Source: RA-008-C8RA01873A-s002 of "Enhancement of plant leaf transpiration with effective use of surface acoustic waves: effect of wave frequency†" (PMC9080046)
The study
The authors place living leaves of Epipremnum aureum (Scindapsus) on a device that generates surface acoustic waves (SAW) at 10, 15 or 20 MHz, and test whether and how wave frequency affects water transport and transpiration.

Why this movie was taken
It follows dye in one leaf during SAW stimulation. The cut leafstalk (about 7 cm) stands in blue food dye diluted 1:5 in water; blue or darker staining reports where dye solution has been carried. The single view shows part of the blade, with the leaf margin, the chosen stimulation region, near the bottom. The margin rests on a PDMS sheet over the SAW substrate; the comb-shaped metal electrodes below the leaf generate the waves (aperture 6 mm). The frequency is not labelled; 10 MHz is likely from file order and electrode spacing, but not certain. CCD camera images were taken every 10 min for 2 h, matching the 13 frames, at 25 °C and 40% relative humidity. No clock or scale bar is printed.

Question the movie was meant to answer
Does the distribution of dye in the leaf change during SAW stimulation, and if so when and where?

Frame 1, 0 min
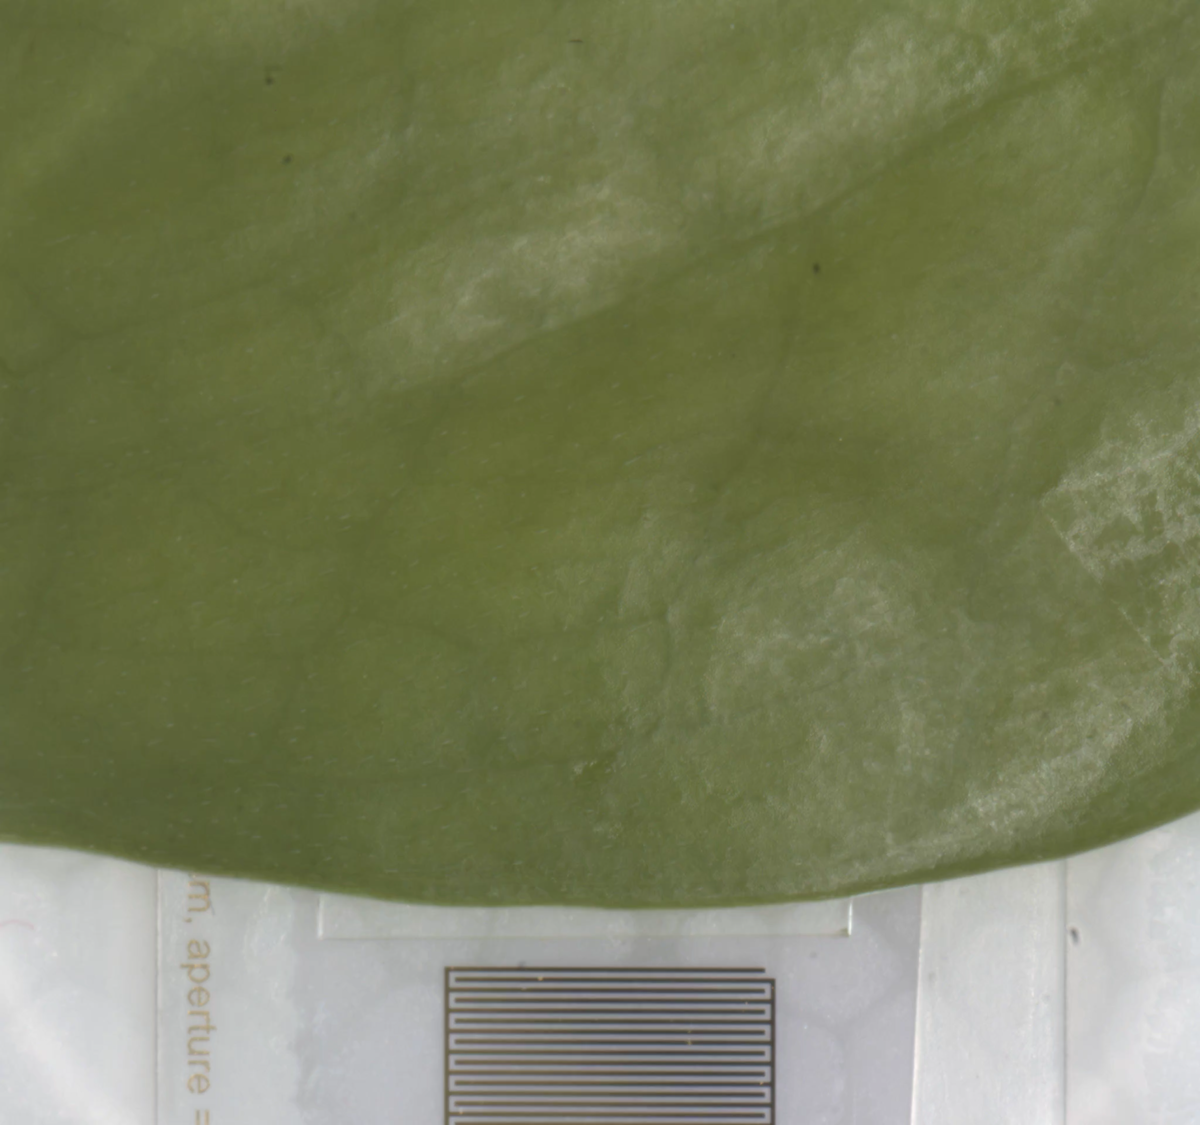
This Epipremnum leaf is a living evaporator fed by xylem. Water normally leaves as vapour, mainly through stomata, and the tension this creates in the wet mesophyll walls draws more water up the leafstalk, through the lateral veins and into the fine vein mesh. Dissolved dye should ride the same stream, but it does not evaporate and enters living cells poorly, so it would probably collect in veins and cell walls where water is delivered. Staining therefore records cumulative delivery rather than instantaneous flow.

The experiment asks whether vibration alters that delivery. The margin lies on PDMS just ahead of the electrodes, so the nearest tissue should receive the strongest stimulus. Waves could act on stomata, on liquid in the vessels or walls, or through mild heating; this view alone cannot separate these.

At the start, the blade looks intact and its margin lies flat. The lateral veins show only as faint lines slightly darker than the chlorophyll-rich mesophyll, and neither they nor the margin carry distinct blue staining, so little or no detectable dye has reached this region. The whitish patches are probably surface glare, which could mask weak staining there. A small rough spot near the margin is already present, so it predates any change we see later.

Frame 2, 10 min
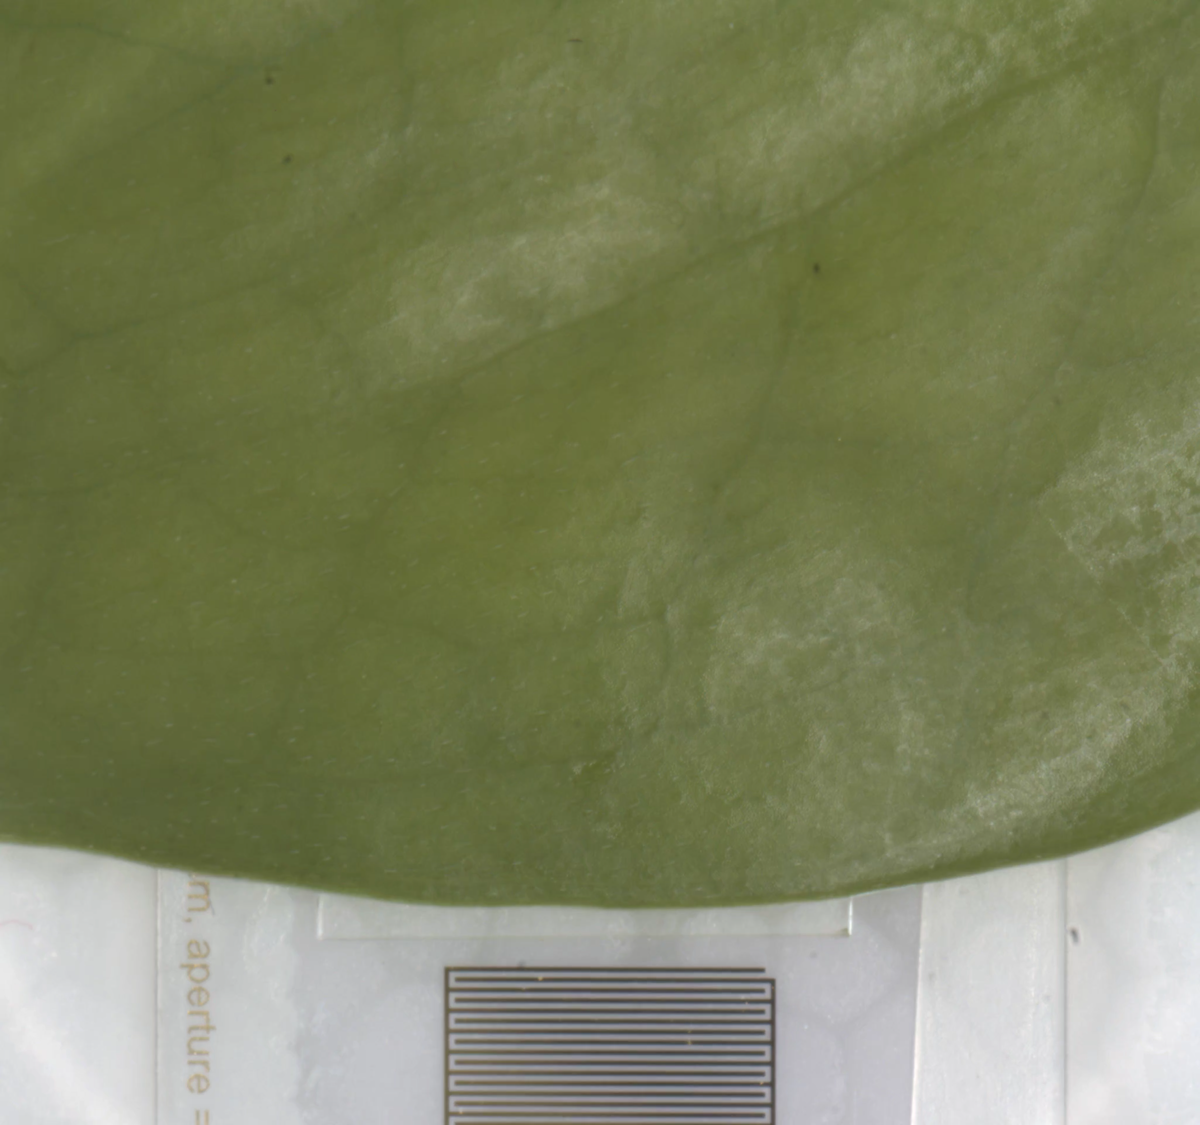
The xylem has probably begun bringing dye into this part of the blade, but so far only along its larger, upstream veins. Some lateral veins well away from the margin stand out as slightly darker, greyer lines than at the start, while the finer veins between them and the veins near the margin look essentially as before. That order fits dye arriving through the wide supply vessels, the low-resistance path, before it reaches the mesh they feed. The whole scene is a few per cent brighter, bare substrate included, so the brightening is not a leaf response. The gain in the laterals is small, so dye arrival remains provisional until the veins darken further.

The first change lies far from the electrodes, and neither a stained vein nor a stained patch has formed at the margin facing them. Ordinary transpiration pull could therefore account for this early delivery; a local SAW effect is not yet evident. The margin keeps its outline, with no sign of wilting or curling.

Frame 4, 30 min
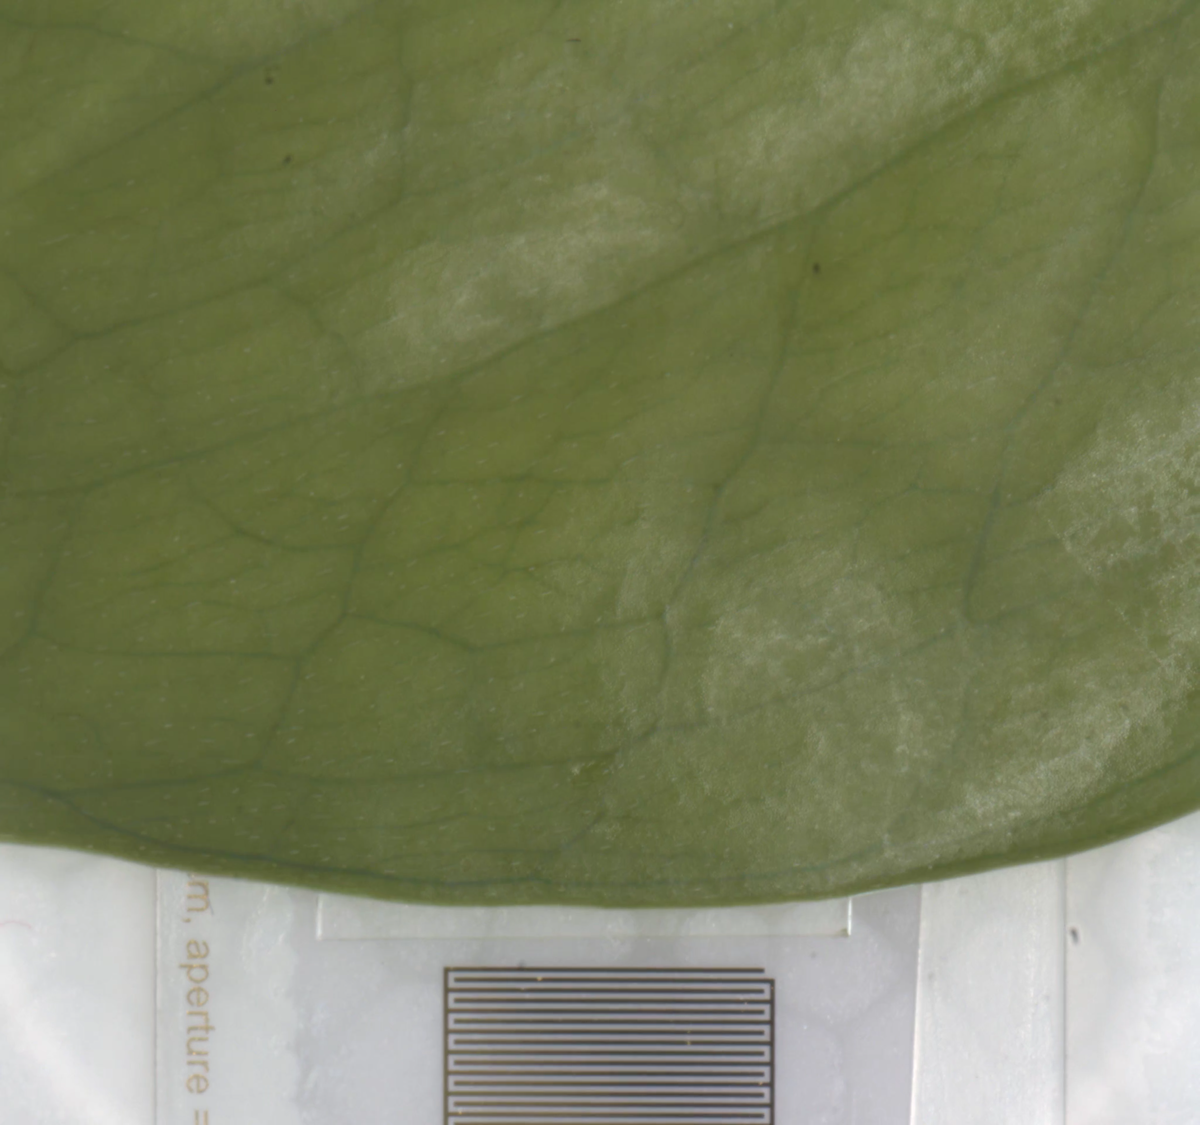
The xylem is now clearly carrying dye through this part of the blade, settling the doubt left at 10 min: the veins keep darkening through 20 and 30 min without the blade brightening further. By 20 min the laterals have gained much of their stain and the first minor veins show. By 30 min cross-connections and many short minor veins are visible too, so dye has moved from the wide supply vessels into the finer mesh that delivers water to the mesophyll.

Dye reaches the vein running just inside the margin early. It is already a thin, nearly continuous line at 20 min and darkens by 30 min, while the thin vein parallel to it opposite the electrodes shows only at 30 min and the last stretch of the nearby lateral is still faint. This marginal vein links the ends of the laterals, so the edge facing the electrodes was probably fed at first along this loop as well as by its own lateral. Its staining extends well to either side of the electrodes, and distant veins darden over the same interval, so transpiration pull still suffices as an explanation. The mesophyll between veins shows no clear stain; dye probably remains largely in the vessels, with too little in the surrounding walls to detect.

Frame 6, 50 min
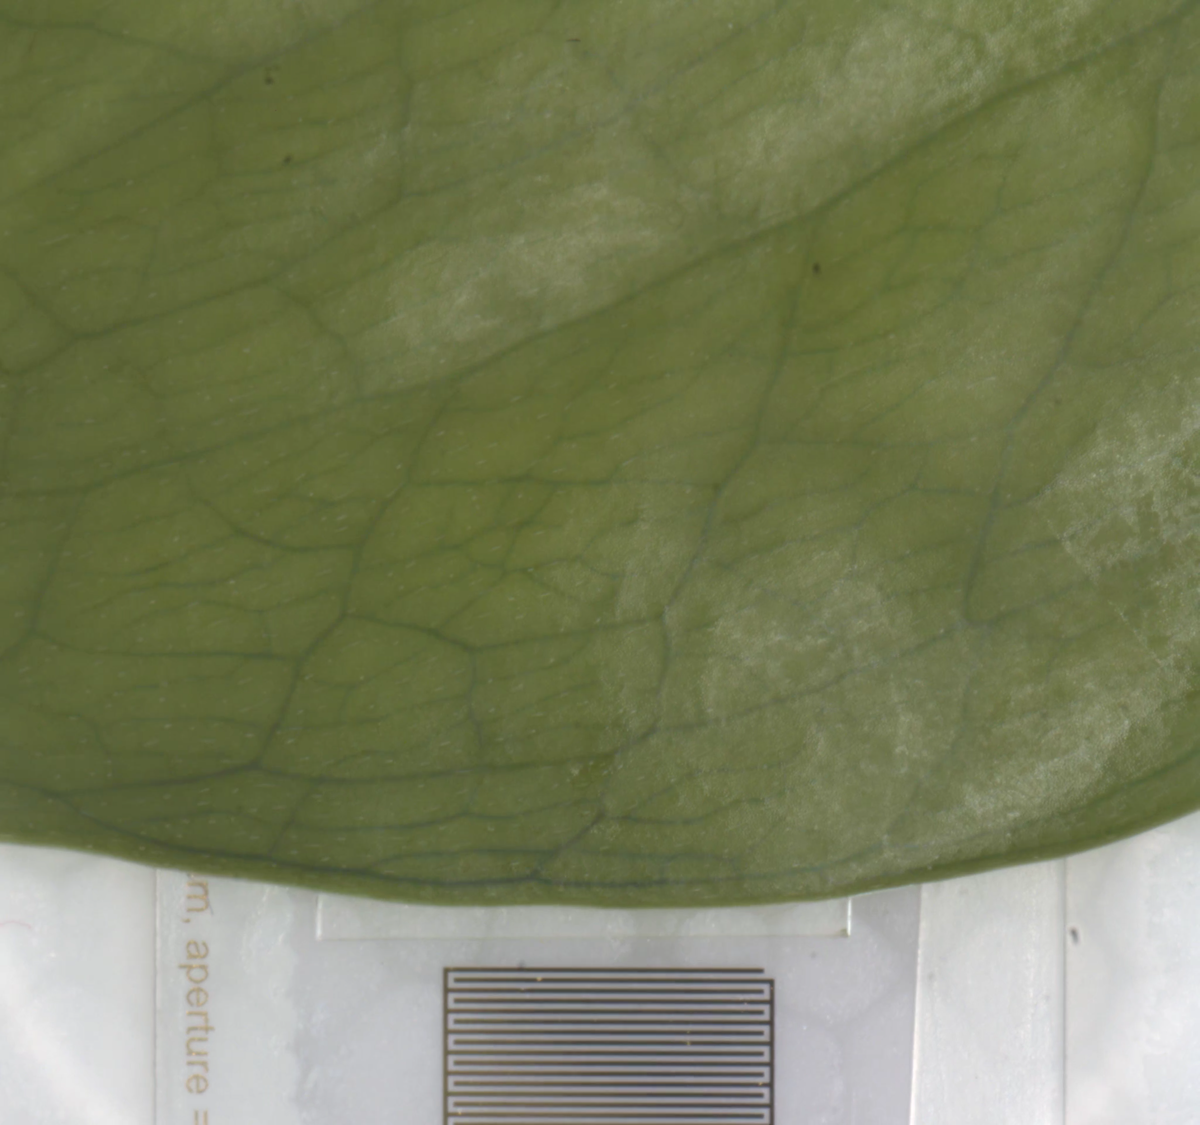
The leaf is now feeding dye into its finest visible veins, and the stain is building up most strongly at the margin facing the electrodes. There, a lateral vein that was faint at 30 min darkens at 40 and again at 50 min down to its junction with the marginal vein. The marginal vein becomes a thick dark line beside this junction, and several thin veins parallel to the edge fill in behind it.

This is the first hint of local enrichment near the stimulation region. SAW could be raising evaporation or moving liquid there, but an edge where laterals converge, and which often loses water quickly, might also collect dye without any vibration. Minor veins far from the electrodes also appear over these 20 min, so the transpiration stream is still supplying the whole blade. The mesophyll between veins remains largely unstained, so most visible dye is still in or close to the xylem.

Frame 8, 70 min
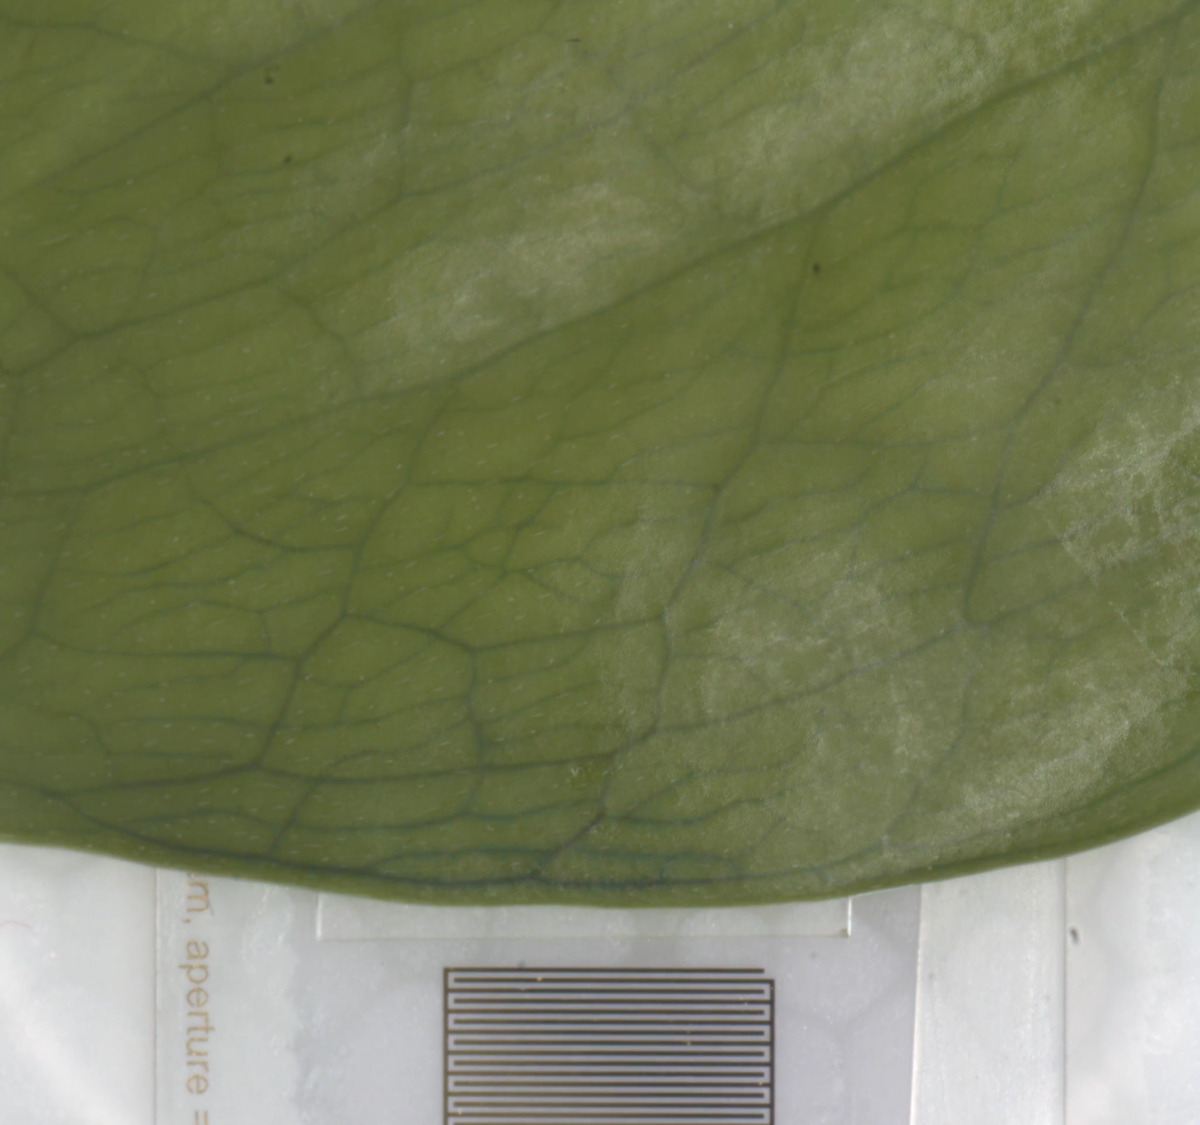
The leaf is now leaving dye in and around its fine veins at the stimulated edge faster than in the major veins behind it. From 50 to 70 min, the marginal vein and the thin veins parallel to it become darker and blurrier. On one side of the lateral's junction, the marginal vein grows a ragged fringe of short dark spurs on both flanks, and one cross-link to the parallel vein, with a curved link beyond it, becomes distinct. The spurs may be very fine side veins or stained walls just outside the vein; the soft outlines suggest that some dye has crossed the bundle sheath. Solute left behind where water moves on would collect in this way.

The densest stain lies over the PDMS, opposite the electrodes. Along the margin, the vein continues past one electrode edge only as a narrow line, although glare partly veils that side; past the other edge the veins also darken, more weakly. This strengthens the case for a local SAW effect, such as faster evaporation or liquid movement, but there is no unstimulated leaf to compare. Minor veins deeper in the blade also darken, so general delivery continues. The margin shows no wilting.

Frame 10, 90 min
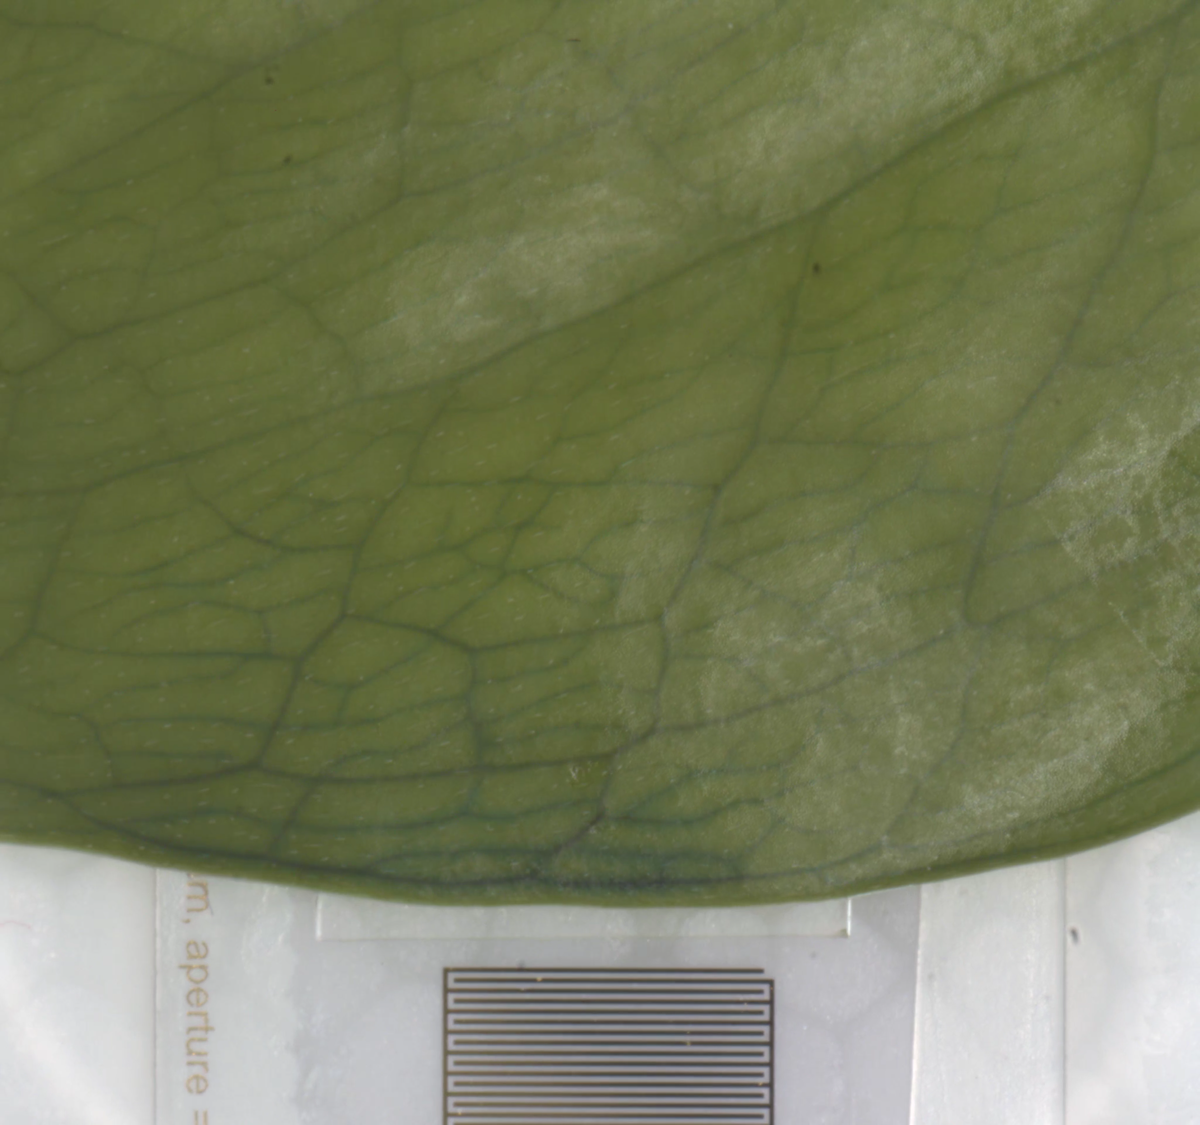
Dye is now leaving the fine veins at the stimulated edge and spreading into the tissue between them. At 70 min the tissue between the marginal vein and the thin vein parallel to it was still mostly green. By 80 min blue haloes widen from both veins, and by 90 min, on one side of the lateral's junction, they have largely merged into a diffuse stained strip, while a pocket on the other side stays green. The outer flank of the marginal vein stains too. Dye has probably passed the bundle sheath into mesophyll walls and is accumulating there as water evaporates, though stain in still finer veins could look similar.

The major laterals change little, so supply looks fairly steady while the delivery end keeps collecting dye. The strip is lopsided: it is densest off-centre, ends abruptly just inside one electrode edge, and on the other side weakens gradually for several millimetres beyond the electrode width. That favours a local SAW effect, but the taper shows that vein layout probably shapes it too. The outermost rim shows little stain, so the dye is collecting around the vein mesh rather than at the very edge of the blade. Minor veins deeper in the blade also become bluer and slightly broader, showing the same process more weakly.

